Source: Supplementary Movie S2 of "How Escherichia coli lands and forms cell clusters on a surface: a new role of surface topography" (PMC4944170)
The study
The authors grow E. coli on the silicone PDMS, either smooth or moulded into 5 µm tall parallel ridges of different widths, and examine how single cells attach and behave there.

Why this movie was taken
It follows wild-type E. coli (RP437/pRSH103, constitutively expressing a red fluorescent protein) attached at the edge of a narrow (5 µm wide) ridge, for comparison with cells attached elsewhere. These are cropped, processed fluorescence images in greyscale: bright is the cell body, and the ridge is not visible. The red outline is an ellipse fitted by the tracking software ACTIVE to find the cell's centre; it is not a stain. Apparent length is the cell's projection onto the image plane. Single panel; axes are in pixels, about 0.16 µm each according to the paper's trajectory plots, and the display is stretched horizontally. Images were collected over 41 s; 26 frames, no printed clock. The movie number follows the file name and caption; nothing in the frames confirms it.

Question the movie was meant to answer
How do the position and orientation of the cell body change over time when a cell is attached at a ridge edge?

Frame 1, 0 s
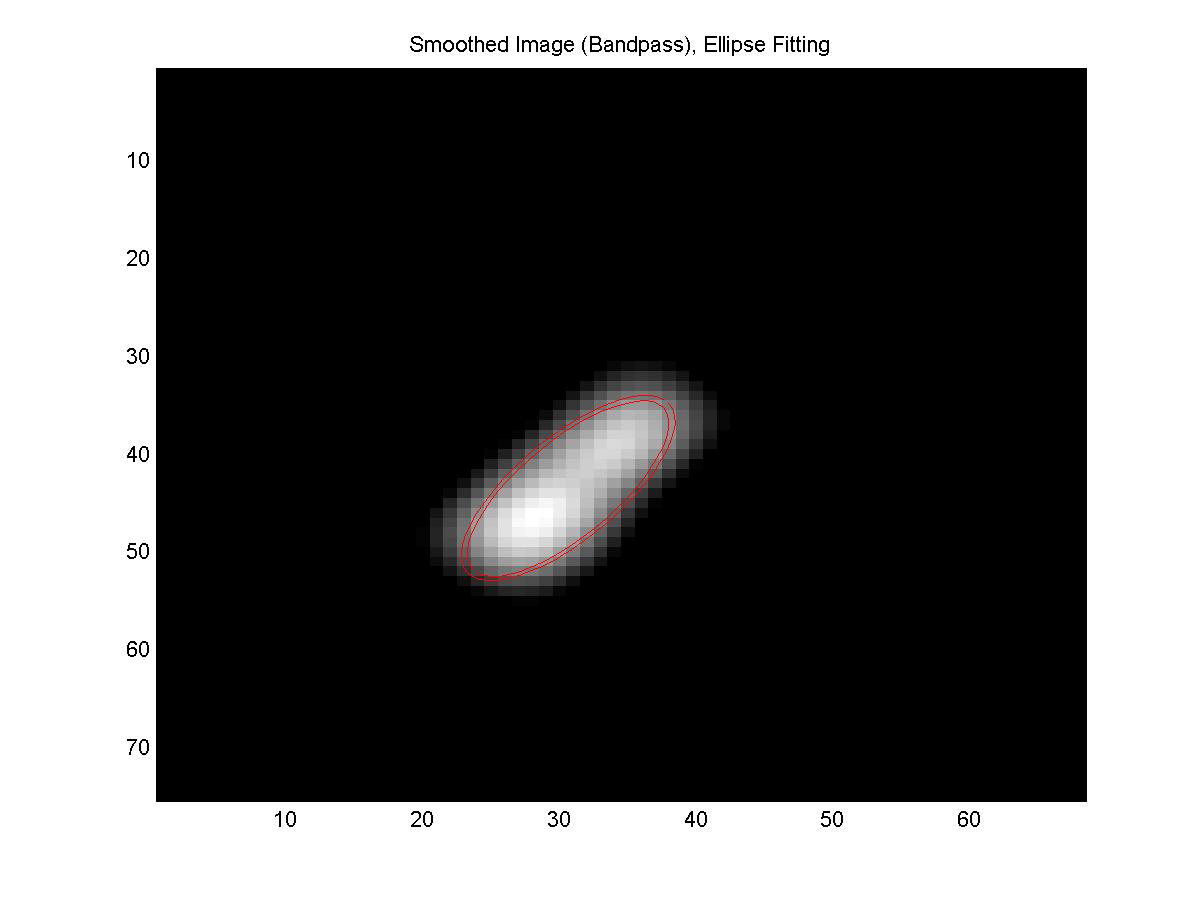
The system is a single E. coli of strain RP437, a motile wild type commonly used in chemotaxis research, held at the edge of a 5 µm wide PDMS ridge. From other work, such cells carry several flagella, each turned by a proton-driven motor that switches between counterclockwise and clockwise. When a filament or another appendage sticks to a surface, motor torque can swing the body instead of propelling it. Adhesins such as fimbriae, and contact along the cell wall, resist that motion. At an edge, part of the body may hang over the groove with less contact, leaving it freer to pivot or tilt. The movie tests this by tracking body centre and orientation.

At the start the cell shows much of its length in projection: the fitted ellipse spans roughly 24 pixels, close to 4 µm, so the body probably lies mostly along the image plane, at an angle to both image axes. The constitutive red fluorescent protein fills the rod but is brighter toward one pole, with a slight dip near the middle. That could mean the brighter end is nearer focus because the cell is tilted, or that the cytoplasmic protein is unevenly distributed, perhaps around nucleoids or an early division site. One frame cannot show which pole, if either, is anchored, or whether the motors are turning.

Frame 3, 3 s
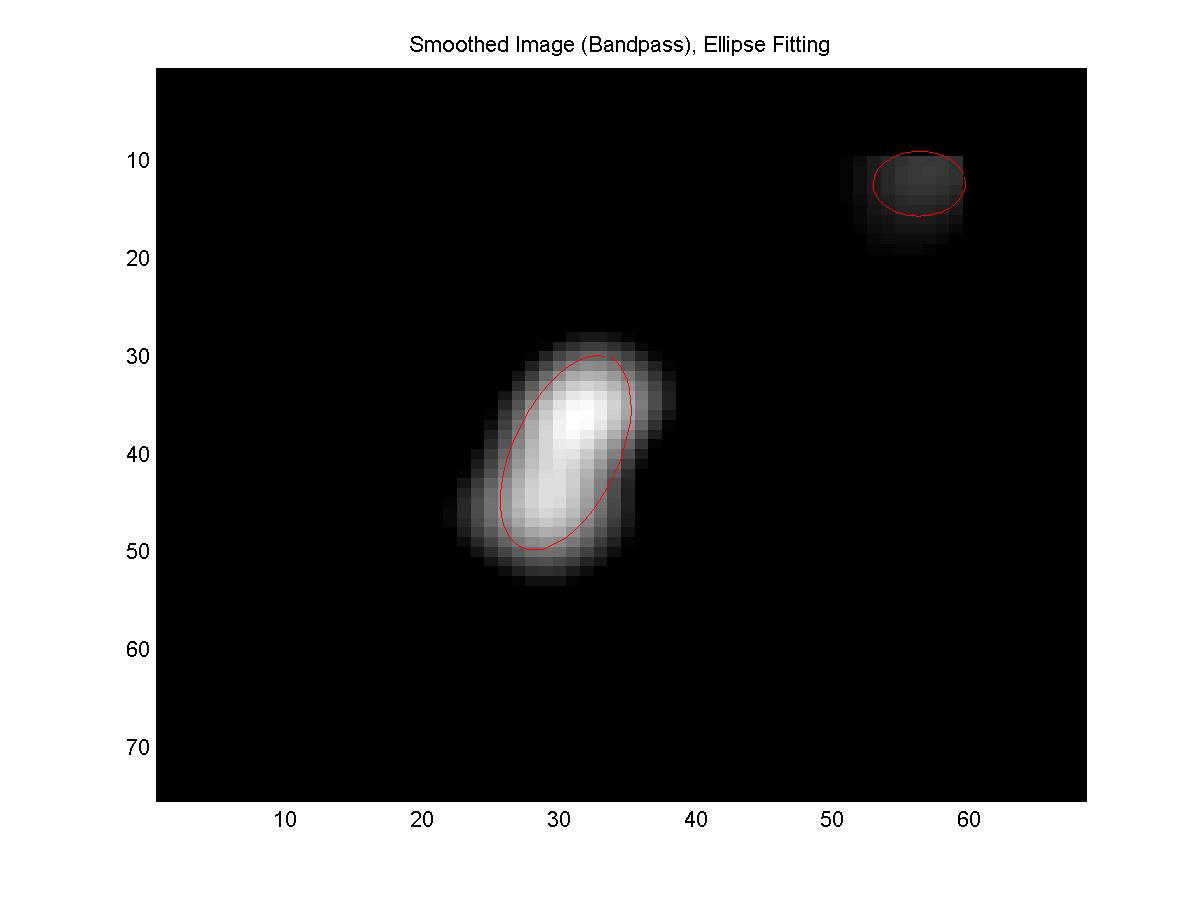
The cell is swinging on its attachment, both tipping out of the image plane and turning within it. By 2 s its projection has shortened from about 24 to roughly 14 pixels, and by 3 s it has lengthened again to about 21. A rod cannot shrink and regrow that fast, so the body must have tilted steeply and then lain back down. Its long axis ends about 20° from where it began, while its centre has moved only about half a micrometre, so the cell is probably still tethered.

The brighter end has also switched to the opposite side. This weakens my earlier idea of a fixed uneven protein distribution and favours changing tilt and focus, although an unseen end-over-end flip could do the same. Flagellar torque at a loosely held contact is the likely driver, but fluid flow or thermal motion is not excluded, and these samples are too sparse to give rotation direction or speed. The faint second object is probably another cell, out of focus.

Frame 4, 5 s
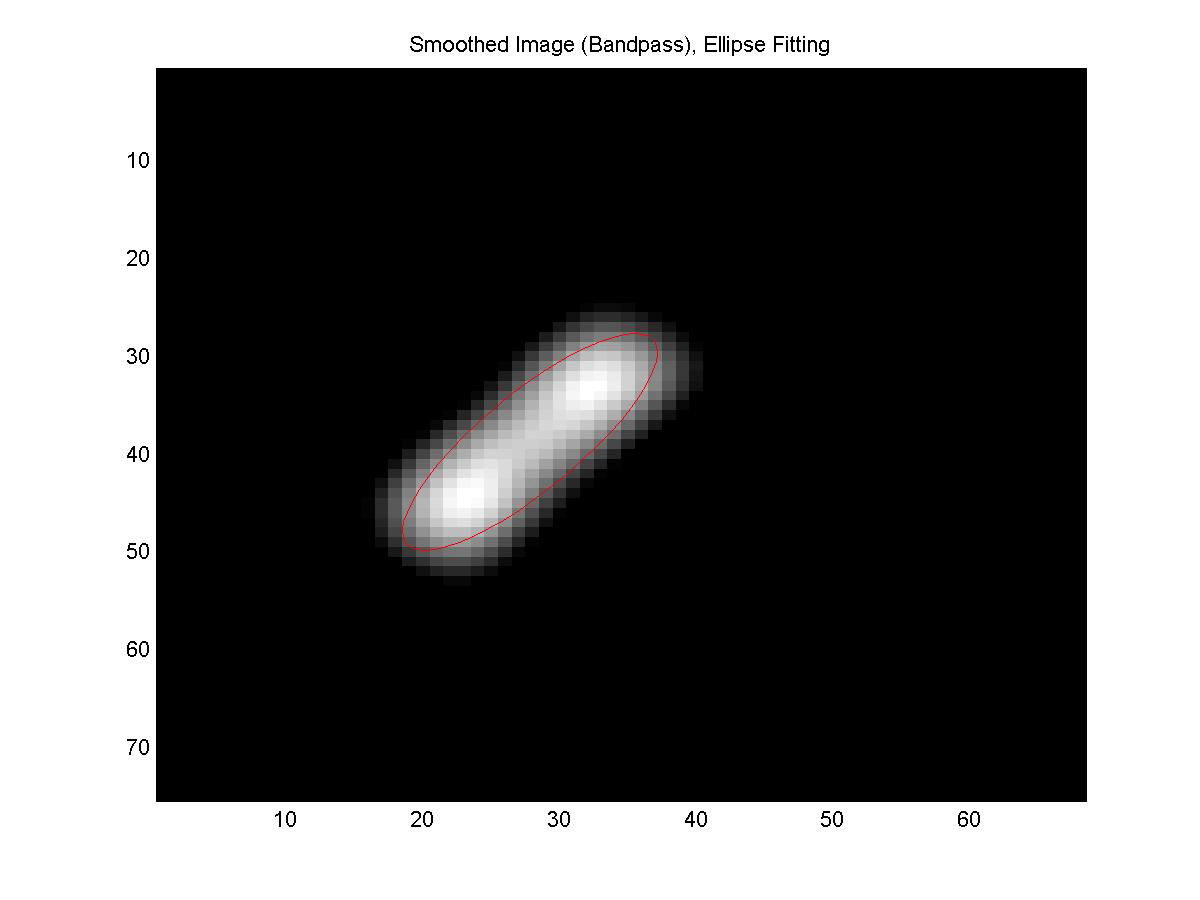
The cell has swung down to lie flatter, while its long axis has turned by about 25° between the two samples. The projection has lengthened from roughly 21 to 28 pixels, about 4.5 µm and the longest yet. That is far too fast for growth, so the body was still foreshortened at 3 s, and probably in the first frame too, where I took it as lying mostly in plane.

Both ends are now similarly bright, as expected if they share nearly the same focus, which further supports tilt as the cause of the earlier one-sided brightness. The dimmer middle persists without a clear waist; a predivisional cell is possible, but filtering could exaggerate the dip.

The centre has shifted only about half a micrometre. If the poles kept their sides, one moved about twice as far as the other, suggesting an off-centre tether. Motor torque remains the likely driver. The faint neighbour is no longer detected, so it probably left or defocused.

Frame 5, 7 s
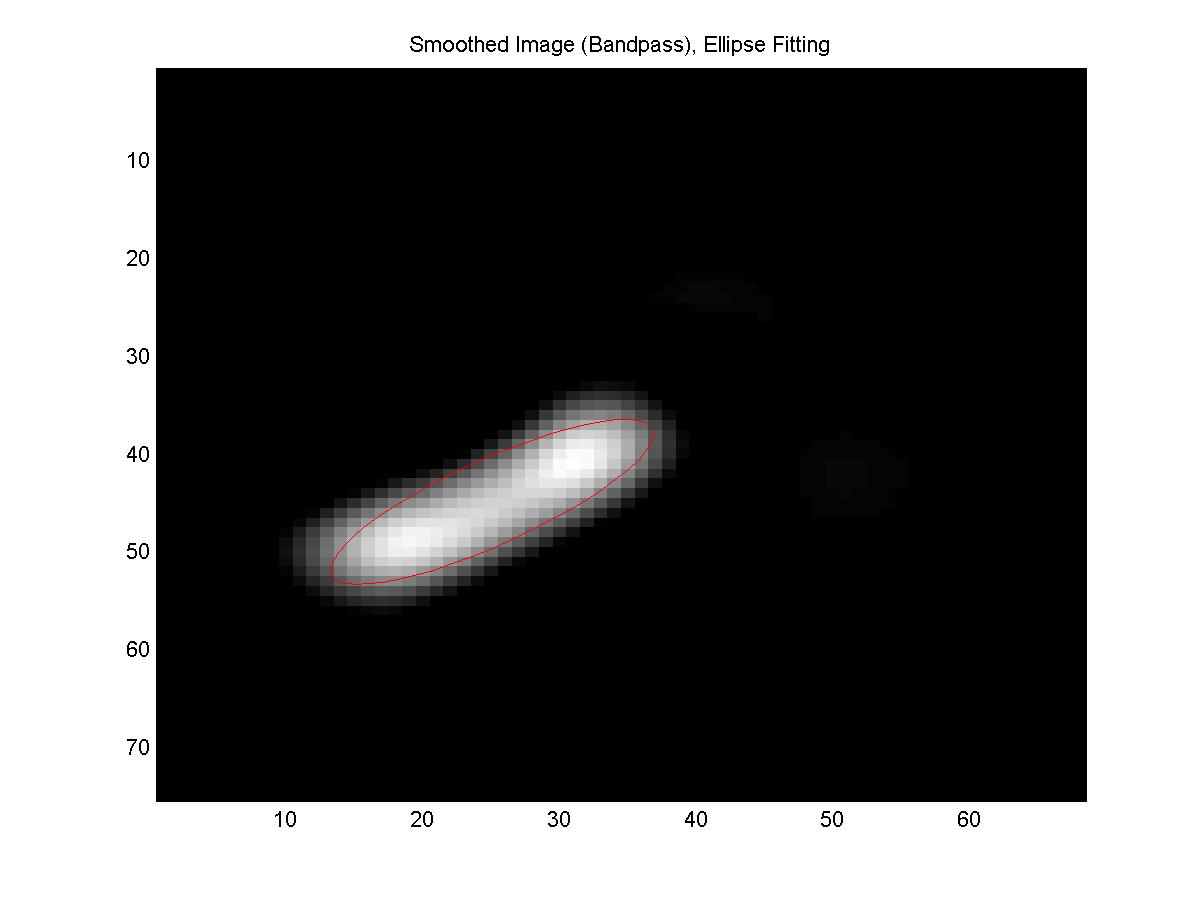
The cell stays flat against the image plane but slides, mostly along its own length, while turning in plane. Its projected length holds near 4.5 µm, so that is probably close to its real length. The apparent turn is about 17°, yet the centre moves roughly 1.1 µm, about twice the earlier steps: about 1 µm lengthwise and only 0.4 µm sideways.

If each pole kept its side, both poles moved about 1 µm or more, and the pivot would lie outside the body. The contact would then have to slip, or a flexible appendage such as a flagellar filament would be the tether. If the poles instead exchanged places, a near half-turn about a point roughly 0.5 µm off mid-cell would fit, keeping the off-centre tether. Motor torque could plausibly drive either, but this sampling cannot distinguish them.

The pole now farther from the faint objects is slightly dimmer, hinting at a small tilt. Those objects may be out-of-focus neighbours.

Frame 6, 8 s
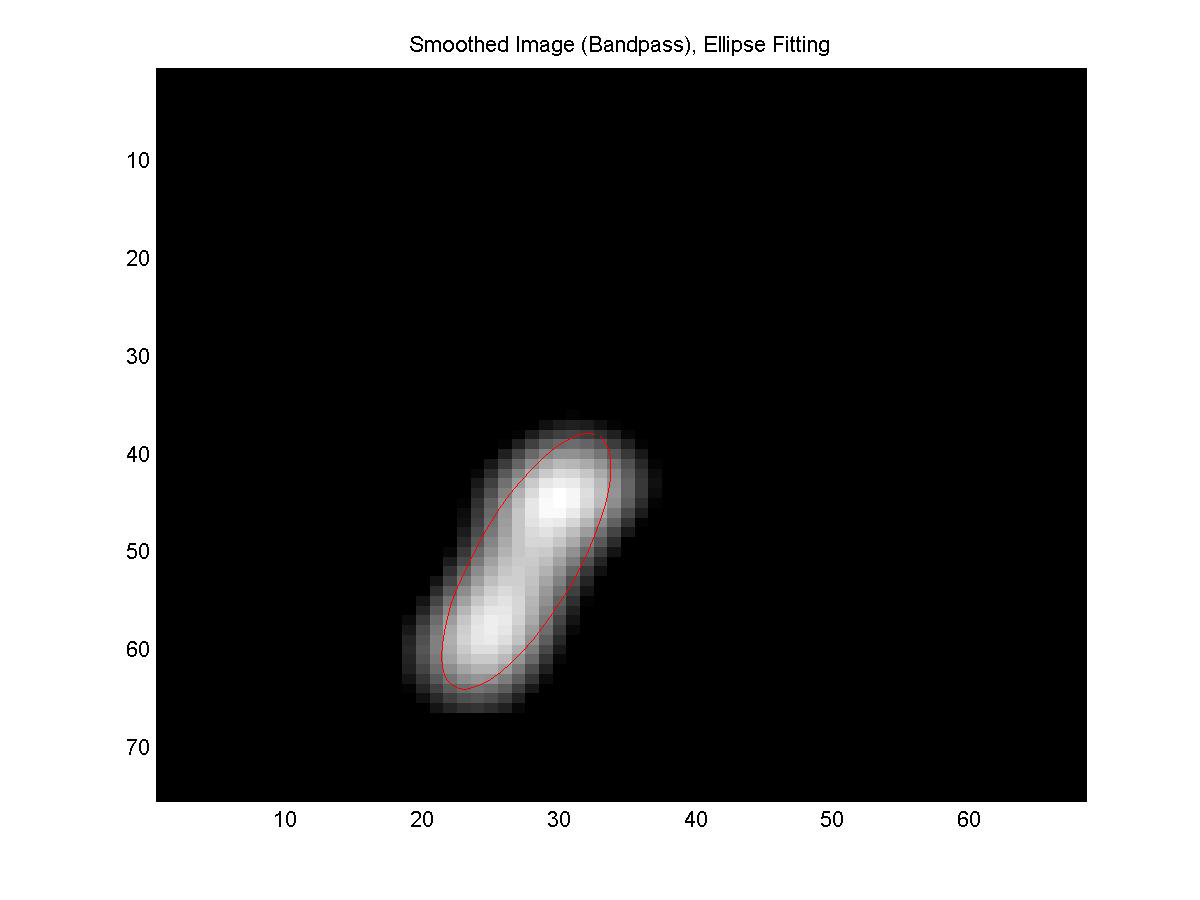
The cell makes another large swing while staying flat: its long axis turns by about 35° in about a second, or much farther if the poles exchanged places. Its projection holds near 28 pixels, further supporting about 4.5 µm as its real length. The motion is therefore mainly in plane, unlike the tipping seen earlier.

The centre shifts about 1 µm again, leaving two readings. If each pole kept its side, one moved over 2 µm and the other well under 1 µm, so the cell pivoted near one pole, on or just beside the body. The slightly dimmer end keeping its side mildly favours this. If the poles exchanged, a turn of about 145° around a point some 0.5 µm off mid-cell would fit, matching the tether inferred for the previous step. Motor torque on a tethered cell could drive either, but flow is not excluded.

The dim middle persists through the turn, so it is probably not caused by tilt alone.

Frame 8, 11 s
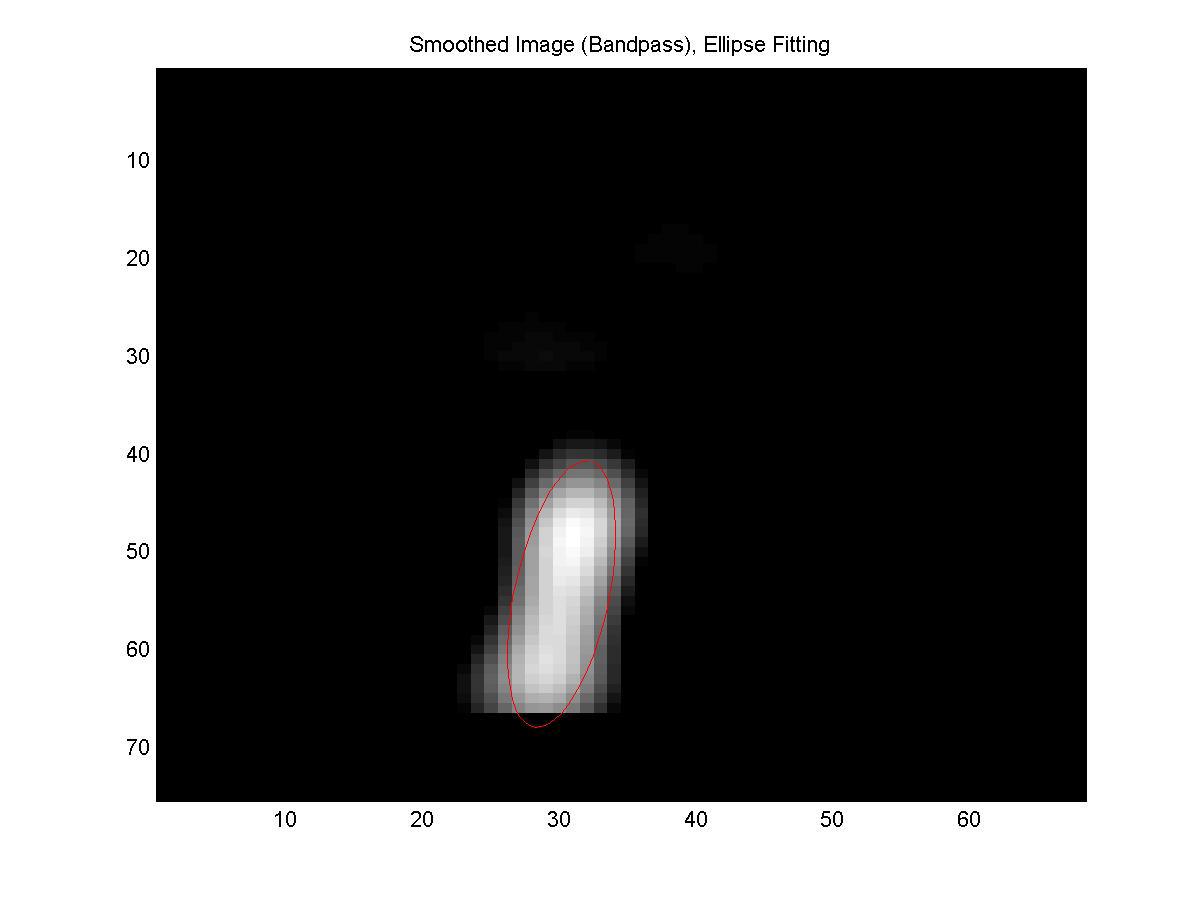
The cell first slows, then shifts about 1 µm obliquely, roughly 0.8 µm along its length and 0.6 µm sideways. Until 10 s it turns only about 5° and its centre moves about 0.3 µm, so the sampled swings are uneven, as expected if motor torque or surface friction varies, though a full turn between samples would look the same. By 11 s it has turned another 5–7°, while its projection stays near 4.4 µm, so it still lies fairly flat. The far pole is cut off by the processed image's border, so the length and the size and direction of the shift are less certain here.

If the poles kept their sides, both moved about 0.8 µm or more, which a pivot about a fixed point on the body cannot give; the contact must slip or the tether flex. A near half-turn about a point some 0.5 µm off mid-cell would fit just as well. The brighter end staying on the same side mildly favours slipping, but a tilt imposed by the edge could also keep that side brighter whichever pole is there.

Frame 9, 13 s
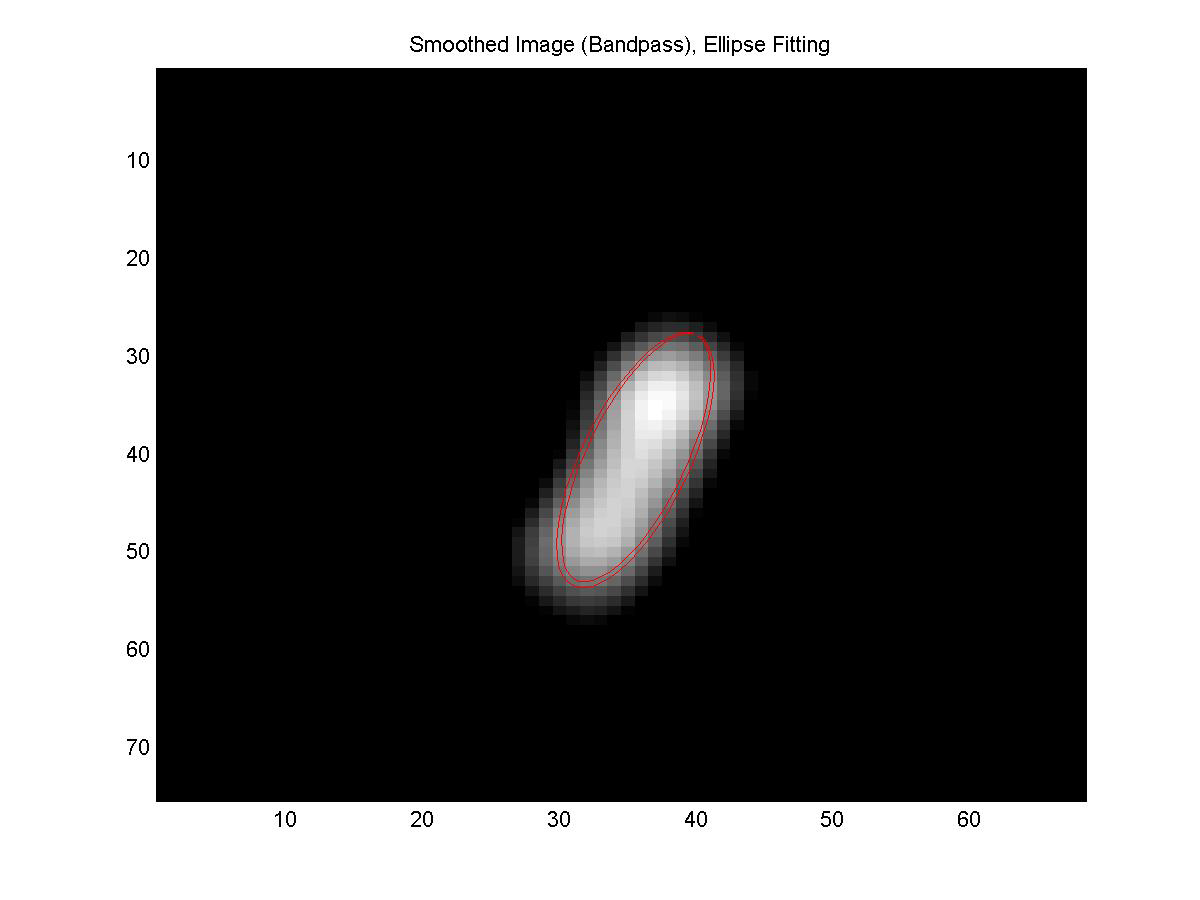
The cell shifts about 2.3 µm, roughly half its body length and its largest step so far, almost straight along its long axis toward the side of its brighter end. It turns only about 10°, and its projection stays near 27 pixels, so it still lies fairly flat.

This weakens my earlier half-turn reading: a fixed tether 0.5 µm off mid-cell could move the centre by at most about 1 µm in plane. A half-turn would now need a pivot near 1.2 µm off mid-cell. More likely the contact slipped, was remade, or runs through something long and flexible such as a flagellar filament. The bright end leading is compatible with sliding but does not prove it. Free swimming in E. coli, typically about 20 µm/s, would usually carry it farther, so it probably remains restrained. Motor thrust or flow could supply the push.

The mid-cell dip is now faint, weakening the predivisional idea.

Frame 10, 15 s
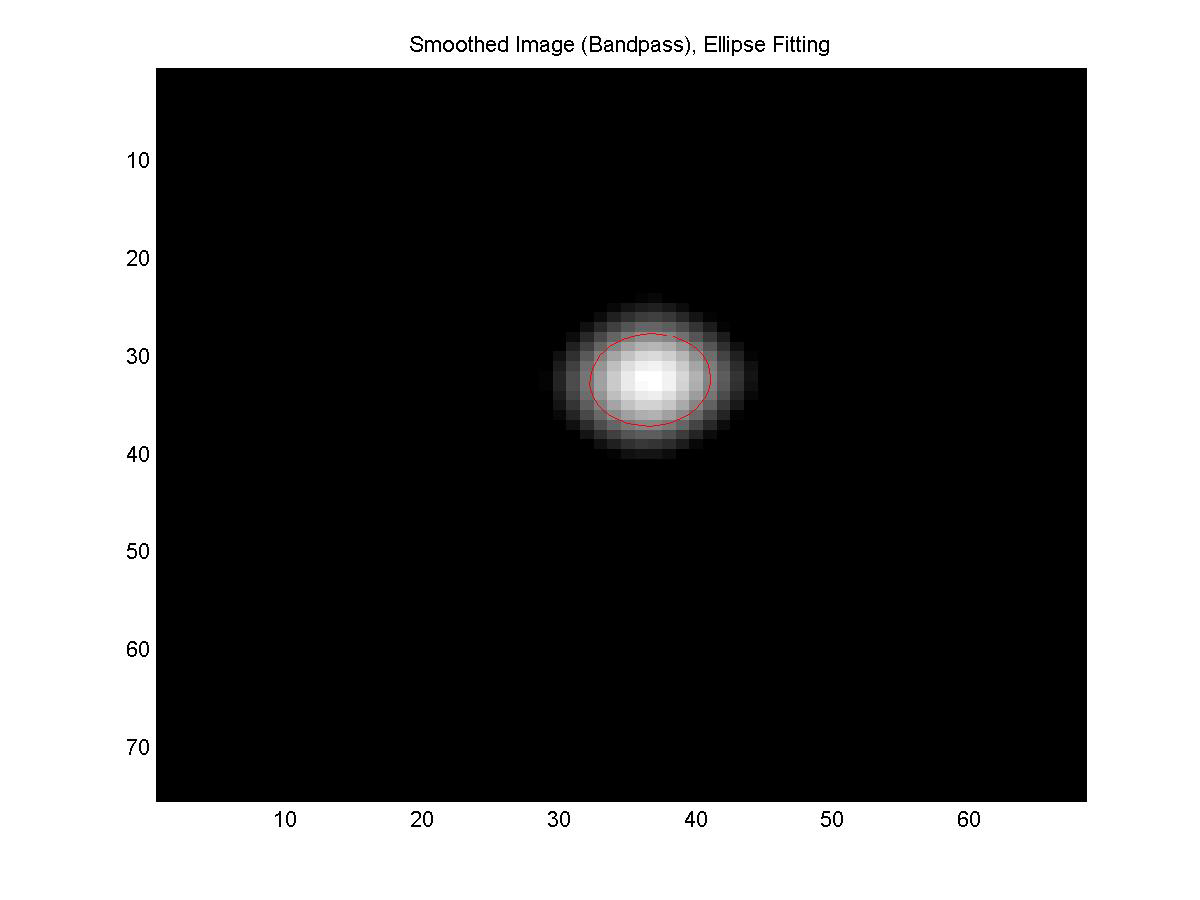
The cell now stands almost on end, with its long axis nearly perpendicular to the image plane. Its projection collapses from about 27 pixels to a nearly round spot about 9 pixels across, close to the rod's own width. This is the most complete tipping so far, again too fast for any change in cell length, and fits a 4.5 µm rod viewed end-on.

The spot lies where the brighter end was at 13 s, while the other end's former position is empty. The centre's roughly 1.3 µm shift is thus mostly what pivoting near that pole would produce, without another long slide. That pole is probably the held one now, perhaps through a contact remade during the preceding slide.

An edge would give the free pole room to dangle into the groove or point into the liquid; a single projection cannot say which. Flagellar torque probably drove the tilt, but flow or thermal motion on a flexible tether could also contribute.

